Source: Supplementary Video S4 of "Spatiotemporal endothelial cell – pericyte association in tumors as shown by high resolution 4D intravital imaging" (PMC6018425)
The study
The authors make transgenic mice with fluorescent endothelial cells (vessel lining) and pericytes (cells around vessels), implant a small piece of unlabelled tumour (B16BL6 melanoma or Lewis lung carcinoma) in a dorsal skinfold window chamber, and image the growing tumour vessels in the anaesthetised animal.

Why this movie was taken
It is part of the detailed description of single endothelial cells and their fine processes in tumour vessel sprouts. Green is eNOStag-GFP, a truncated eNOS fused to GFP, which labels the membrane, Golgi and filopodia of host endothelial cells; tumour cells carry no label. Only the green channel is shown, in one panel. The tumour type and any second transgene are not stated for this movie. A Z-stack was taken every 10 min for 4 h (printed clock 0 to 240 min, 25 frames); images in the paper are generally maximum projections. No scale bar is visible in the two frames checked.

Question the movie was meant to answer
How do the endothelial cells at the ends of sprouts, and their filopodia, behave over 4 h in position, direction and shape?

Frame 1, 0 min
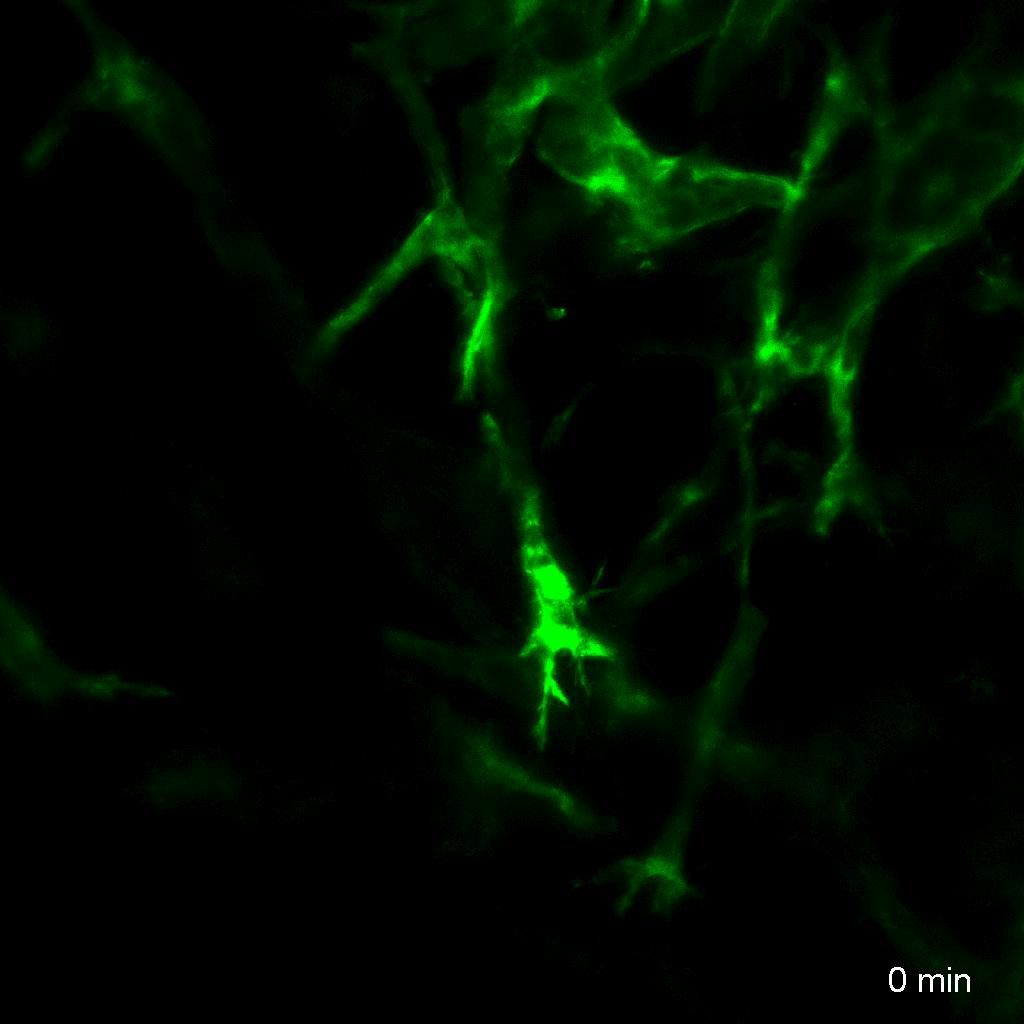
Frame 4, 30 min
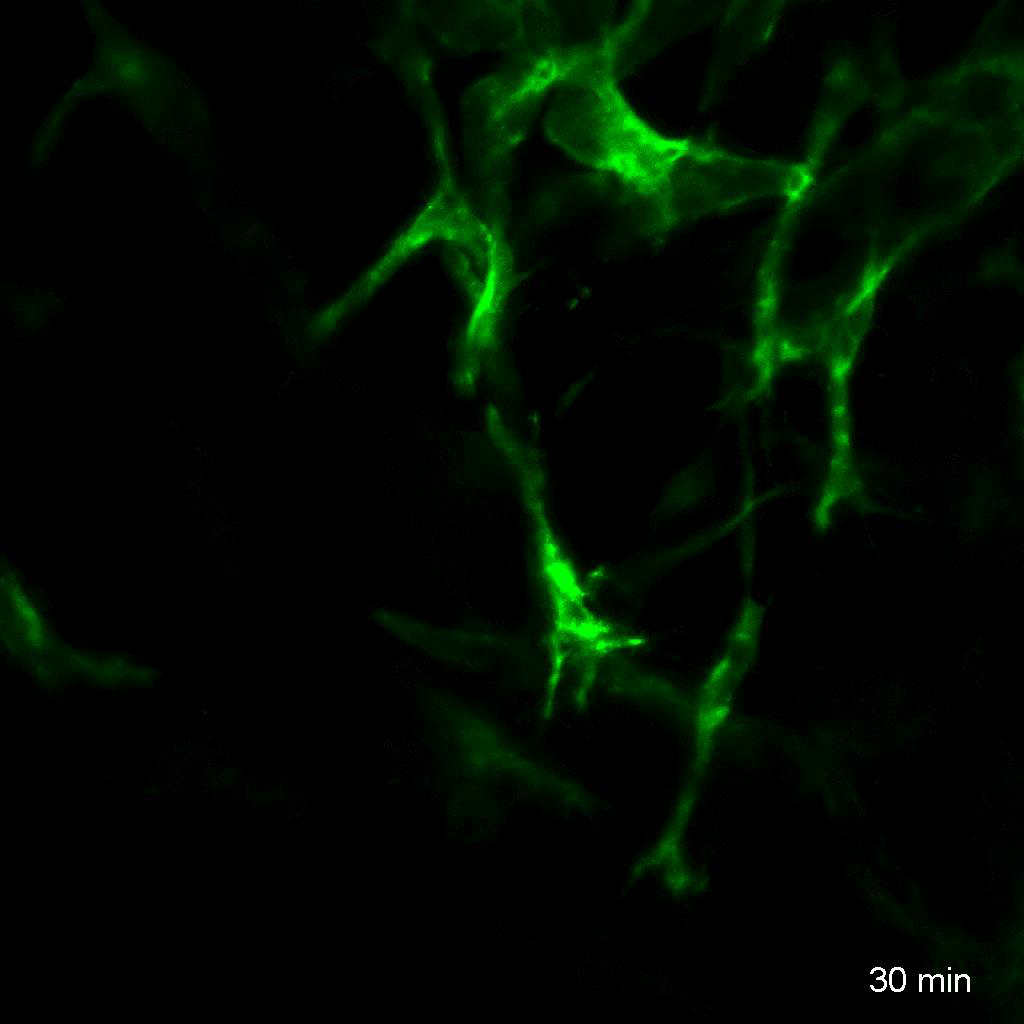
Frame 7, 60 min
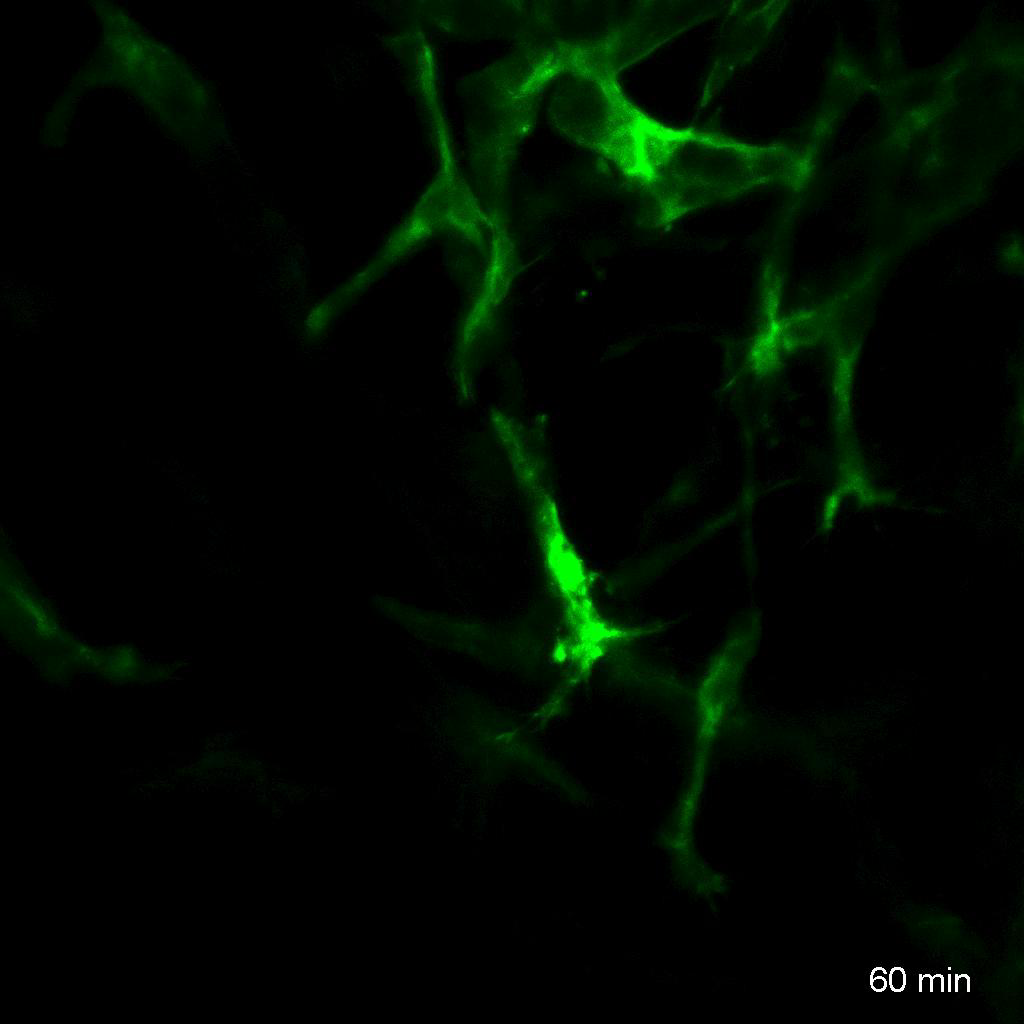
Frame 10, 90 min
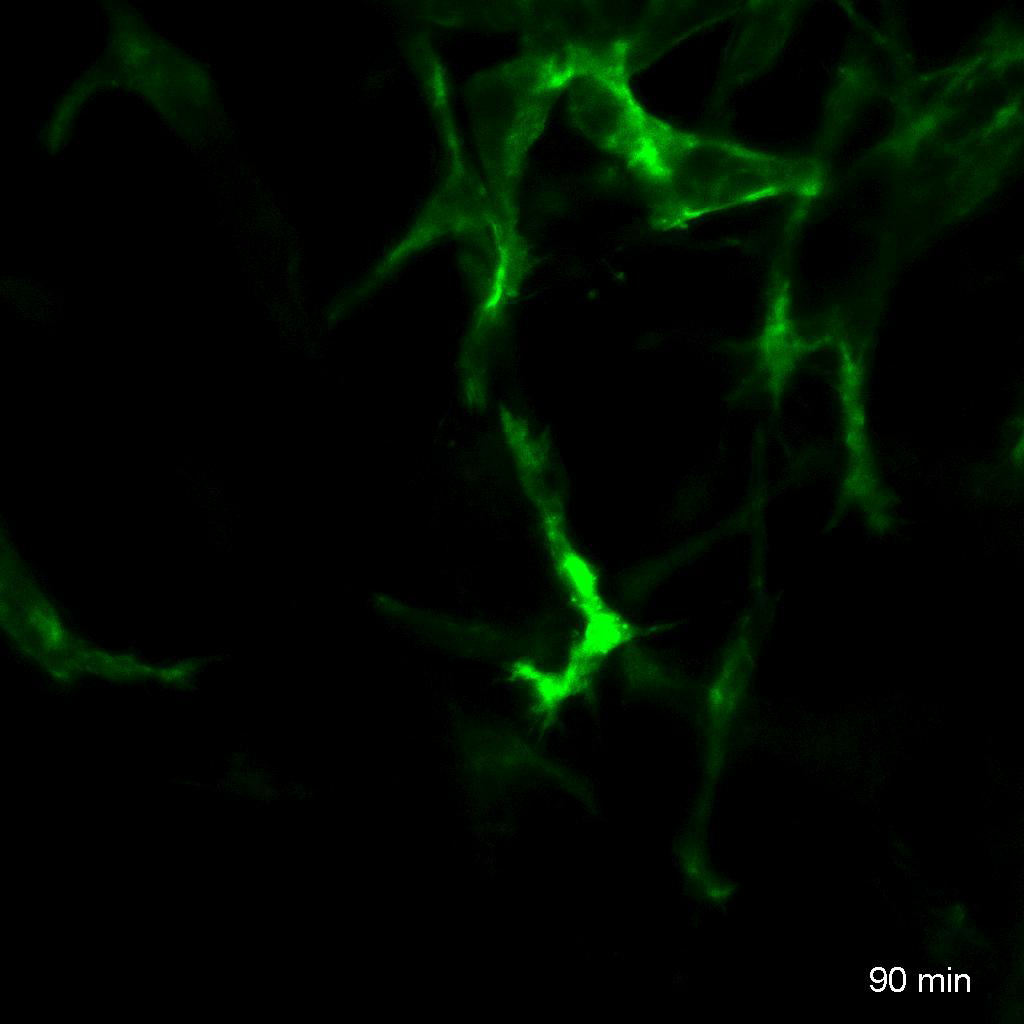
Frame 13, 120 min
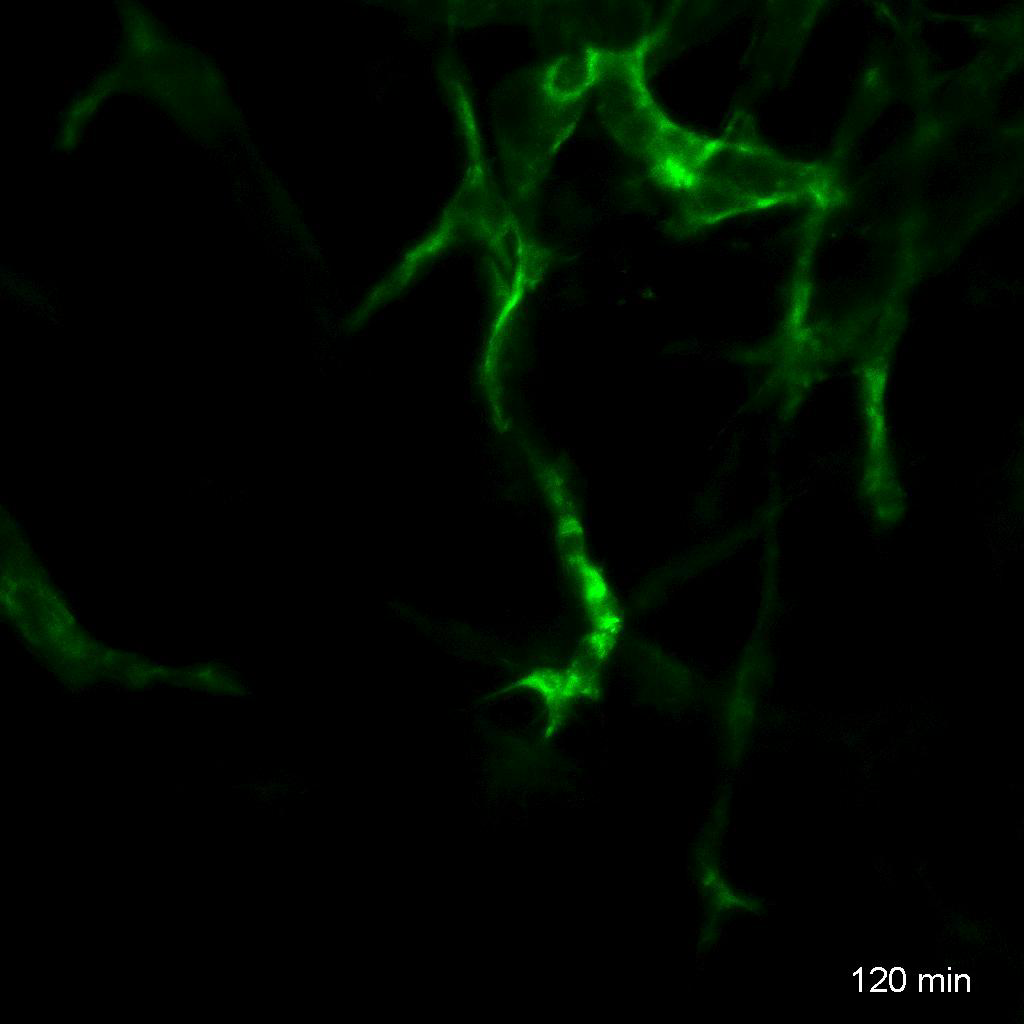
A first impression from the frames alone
A long arcing process appears to withdraw to the junction, then extends again in roughly the same direction. Seen: the early gap holds a small spindle-shaped signal. At about 30-60 min a faint arc runs between it and the junction, and the spindle shifts progressively toward the junction. By about 110-120 min a process points this way from the junction, is short at 160-170 min, and becomes a longer, sharp, curved spike by 210-240 min. The notes treat the opposite spike only as a later structure. Inference: the junction may have had an older arm there whose tip retracted, and the later spike may reuse a matrix track or remnant. The spindle could instead be a separate cell or a process fading out of focus.

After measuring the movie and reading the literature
A thin vessel arm retracts; a spike follows
In one movie of a growing mouse tumour, a faint, bead-tipped arm of a young vessel pulls back about 30 µm in 90 minutes, and later a brighter spike grows from the same junction in a similar direction but along a line some 10 µm to one side.

What could not be tested comes first. Whether a later spike reused the track of an earlier arm needs depth, a matrix label or repeated events. This is one projected movie with one arm and one spike, and none of the paper's three other movies is a time-lapse.

Two events are seen. With frames aligned to the junction, a small bright spindle slides 116 pixels, about 31 µm, toward the junction over 90 minutes. A thin thread joins it to the junction, most clearly at 50-60 minutes. Neighbouring vessels shift at most about 7 pixels meanwhile. It looks like a thin arm with a swollen tip being drawn in. It stops about 25 µm short and fades by 140-150 minutes. From about 160 to 210 minutes a bright spike then grows some 17 µm on the same side.

Whether these are one process is doubtful. The spike runs 8-12 µm to one side of the early arm, whichever of six reference windows is used. A spur is visible as well as the arm in all seven frames from 70 to 130 minutes, although two ridges in the same column are resolved in only four of them, weakly.

Several measurements go against a clean separation. Close to the junction there is a single leftward peak in nearly all frames, turning gradually from the early to the late direction. The arm itself moved downward before fading. A barely detectable streak lies within a few µm of the growing spike. Focus also matters: arm brightness follows an unrelated faint strand later in the movie, a second faint spindle dims while the tip slides, and a blob reappears near the original bead site. The strand shows no trend during the slide itself. I therefore give separate outgrowth about 50%, remodelling or track reuse about 25%, and focus about 20%. The matching direction proves little, since the junction usually has two processes across the sampled arc.

The source paper already says that parts of tip cells regress and that filopodia extend, retract and vanish. Its Figure 4A shows this arm and spike unmarked; Supplementary Figures S4 and S5 concern pericytes. Similar turnover is reported in zebrafish tip cells and cultured neovessels; reuse of basement membrane sleeves is debated for whole vessels over days.

Verdict: a real retraction and a real later outgrowth, ordinary for a sprouting junction. Path reuse is not shown and is disfavoured, though not excluded.

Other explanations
1. Same arm remodelled in place, or track/remnant reused (first reader): about 25%. For: one gradually turning base peak; same curvature; a streak of intensity 1-2 within about 3-5 µm of the spike in f18-23; puncta in the gap move about 40 px down in f10-22, so gap tissue may deform more than vessels (the puncta may instead be motile). Against: 8-12 µm offset, coexisting ridges, no matrix label. Direction match is weak evidence: the junction shows usually 2 (range 1-3) processes across 150 degrees, so a rough reckoning gives close to even odds of one within 20 degrees.
2. Focus or stack-edge change makes an oblique arm seem to slide: about 20%. For: arm brightness follows a separate faint crossbar in f5-19 (rho 0.73, p 0.002; frame-to-frame changes rho 0.38, p 0.18); a second faint spindle dims 50 to 13 while the tip moves (rho -0.94); a blob reappears abruptly near the original bead site in f20-23. Against: crossbar flat during the slide, f1-10 (rho 0.26, p 0.47); a bead travels rather than an edge being cut. It probably contributes to the later fading.
3. Spindle is a separate migrating cell: about 5%. Against: thread to the junction, clearest in f6-7.
4. Lateral drift alone: rejected for the withdrawal; vessel windows move at most about 7 px in f1-9 against about 104 px for the bead.

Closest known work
Nearest, opened by passages: PMC6018425 (source), retraction of tip cell parts and extending/retracting filopodia in the same mice. Left as new: only the description of this one 31 µm arm and the 8-12 µm offset of the later spike.
PMC12702683 (opened by passages): zebrafish tip cells extend and retract protrusions in various directions before a directional phase; other system, no path reuse in passages read.
PMC6713949 (review, opened by passages): neovessels in collagen episodically switch between elongation and regression (cites Utzinger 2015); slower, in vitro.
PMC6045577 (opened by passages): 4 h filopodia imaging and cell retraction during pruning in mouse cornea.
PMC6863948 (opened by passages): empty basement membrane sleeves not reused after 30 days, citing Mancuso et al. for reuse in tumours; whole vessels, days.
PMC8517006 (opened by passages): same group's method paper; its 8 h movie was not opened.
PMC10059686 (abstract only): sprouts retract when SUN1 is depleted.

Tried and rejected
Whole-frame registration (regions drift differently). Puncta as a tissue marker (may be motile). Drift as the cause of the slide. Focus as its sole cause. Signal in the old-arm strip before the spike: 0-1.6% of pixels in f14-21, too faint to decide, and control strip contaminated by the spike in f22-25. My earlier claim that the junction throws out 'several' spikes: counted, usually 2, so narrowed. My earlier claim of clear separateness: base peak is single in most frames, so lowered. Other movies: no time-lapse. Literature searches on sleeve reuse, sprout retraction, episodic growth.

